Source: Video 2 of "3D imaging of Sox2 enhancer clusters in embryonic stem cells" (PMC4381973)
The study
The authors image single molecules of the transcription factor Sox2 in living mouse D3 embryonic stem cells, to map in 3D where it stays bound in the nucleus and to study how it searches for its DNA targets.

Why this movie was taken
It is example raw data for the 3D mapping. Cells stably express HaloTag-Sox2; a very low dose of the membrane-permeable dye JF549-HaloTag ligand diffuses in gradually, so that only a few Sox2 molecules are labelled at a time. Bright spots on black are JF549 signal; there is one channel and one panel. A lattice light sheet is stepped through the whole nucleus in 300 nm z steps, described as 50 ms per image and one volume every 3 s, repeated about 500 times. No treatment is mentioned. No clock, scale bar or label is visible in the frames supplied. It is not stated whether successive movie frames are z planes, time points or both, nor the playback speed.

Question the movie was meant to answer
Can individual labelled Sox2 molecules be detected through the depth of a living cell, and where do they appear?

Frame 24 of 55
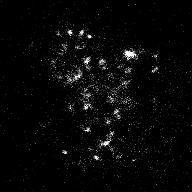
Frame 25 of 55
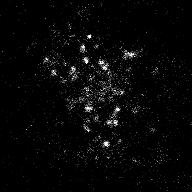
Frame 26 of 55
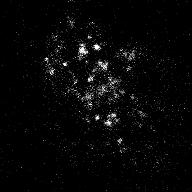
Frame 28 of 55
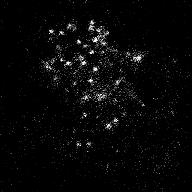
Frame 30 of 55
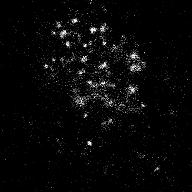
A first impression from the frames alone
A broad Sox2 concentration recurs in one small marginal area through most of the depth of the nucleus. Frames: a patch wider and often brighter than single spots gathers at frame 23, is the strongest signal at frame 24 and fades to haze by frames 26-27. It regathers slightly farther out at frame 28, then stays at nearly one place to frame 36, with extra patches beside it at frames 30-31. Known: an in-focus bound molecule should stay sharp for only a few 300 nm planes. Inference: from frame 28 on, the signal spans about 2.4 µm in depth if each frame is one plane, so several Sox2 molecules are probably bound in a tall, narrow territory, perhaps a cluster of enhancers. A dye aggregate or a dye-filled vesicle beside the nucleus is a real alternative, because the site is marginal and diffuse.

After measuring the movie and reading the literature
Recurring Sox2 patch has at least three centres
In one image stack of one stem-cell field, a fuzzy bright patch at a nuclear edge has at least three separate centres at different depths, and patches as bright or as broad occur elsewhere in the same stack.

The tests that would settle this cannot be run here: binding times over the original 500 volumes, a nuclear-envelope marker, dye-only cells and bleaching steps. Everything below concerns one site in one z stack.

Labelled Sox2 should appear as sharp dots spanning a few optical planes; isolated dots here mostly span three to four. The first reader saw a broader patch recur at one nuclear margin over fourteen planes and proposed a tall territory of bound Sox2.

The broad signal is real. It is the strongest feature of frame 24. Fitted in equal windows, it is at or above the 89th percentile of 340 spots for width in 13 of 14 frames, although a narrow window loses that breadth in three frames. Frame 24 carries about four to six times an isolated dot's signal. Several molecules, or a dye deposit, are therefore likely.

It is not one fixed place. Centres at (129,54), about (136,57) and about (134,63), in frames 23-25, 28-29 and 34-36, differ by much more than their errors. Frames 30-33 are too diffuse to assign a fourth centre. Against this reading, the site resembles itself over three to five planes more than typical windows do (0.47 versus 0.17; 0.31 versus 0.07), so a single extended territory in frames 28-36 remains possible.

It is not unique. Four other columns in the stack are similarly bright, and the site's breadth ranks eighth and twelfth of 61 maxima, though among detected spots it holds three of the five broadest rings. Block shuffling supports an excess over seven to nine planes, marginally with larger blocks; the fourteen-plane excess fails with larger blocks. The control detects columns of six injected molecules, rarely of four. In Video 1, the one testable movie, 10 of 62 columns exceed chance, and those listed lie inside HP1-marked nuclei, mostly away from the edge. An over-labelled nucleus varies only mildly.

Frames 30-36 lie in nuclear haze; frames 23-26 lie at a protruding tip, where a dye deposit cannot be excluded. Video 1 contains one very bright spot outside HP1.

The source paper, in the passages and figures opened, does not describe this patch. It shows pooled compact Sox2 clusters, with correlation near one by half a micrometre. Local Sox2 excess is therefore already known.

Verdict: recurrence and breadth seen; 'several molecules' partly supported; 'tall, narrow enhancer territory' not supported but not excluded.

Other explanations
1. One extended Sox2 territory (frames 28-36, about 2.4 µm), perhaps with internal sub-clusters: about 15%. For: self-similarity and 7-9-plane excess above; frames 30-36 not separable into centres within error. Against: significant shift from frames 28-29 to 34-36, no spot enrichment, 14-plane excess fails with larger blocks; paper's stable-site g(r) is near 1 by about 500 nm and fitted Sox2 range is under about 200 nm; over-labelled Sox2 is mild.
2. Dye aggregate or vesicle for one or more groups: about 13%, most likely for frames 23-26, at a protruding tip with no envelope marker. For: compact, bright, one stable centre (sd at most 0.6 px in frames 23-25), decay over several planes. Video 1 has bright peaks outside HP1 (one of 234, the other 19 listed 111-141). Against: one stationary object would not give three centres; frames 30-36 lie in nuclear haze.
3. Chance overlap in a crowded stack: about 10%. For: p=0.05 (9 planes) and 0.28 (14 planes) with larger blocks; these correct for position, not for choosing the depth window. Against: smaller-block tests.
4. Blur or display clipping: minor; isolated spots are 3.0-3.6 px wide over their planes.

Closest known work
Nearest: PMC4381973 (opened, the source). Same protein, cells and microscope; compact 3D Sox2 clusters. Differs: pools >3 s sites over about 500 volumes, no tall marginal territory. Left as new: only the description of one patch in one stack.
PMC7089971 (opened in passages): Sox2-YPet foci in ES nuclei, co-localising with condensed chromatin; bulk label.
PMC13689515 (opened in passages): super-enhancer hubs rare in mouse ES cells (200 nm contacts); fixed DNA imaging, weighs against a large enhancer column.
PMC7255903 (opened in passages): unbound HaloTag ligands can remain in cells; different dye and cells.
PMC13336672 (abstract opening only): super-enhancer-based transcriptional clusters in stem cells.

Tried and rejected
Sheared scan: isolated spots keep x,y within about 1 px. Repeated or spliced frames: none seen. My first width comparison used unequal fit windows (5 px for spots, 9 px for site); repeated with equal windows, breadth holds in most frames. My earlier claim of three or four groups is narrowed to at least three, because centres in frames 30-33 have 2-8 px error. My earlier claim that adjacent planes mostly correlate at 0.84-0.96 was too strong. Spot-density scan: negative, but insensitive to broad patches, hence the shuffle test with injected-column control.

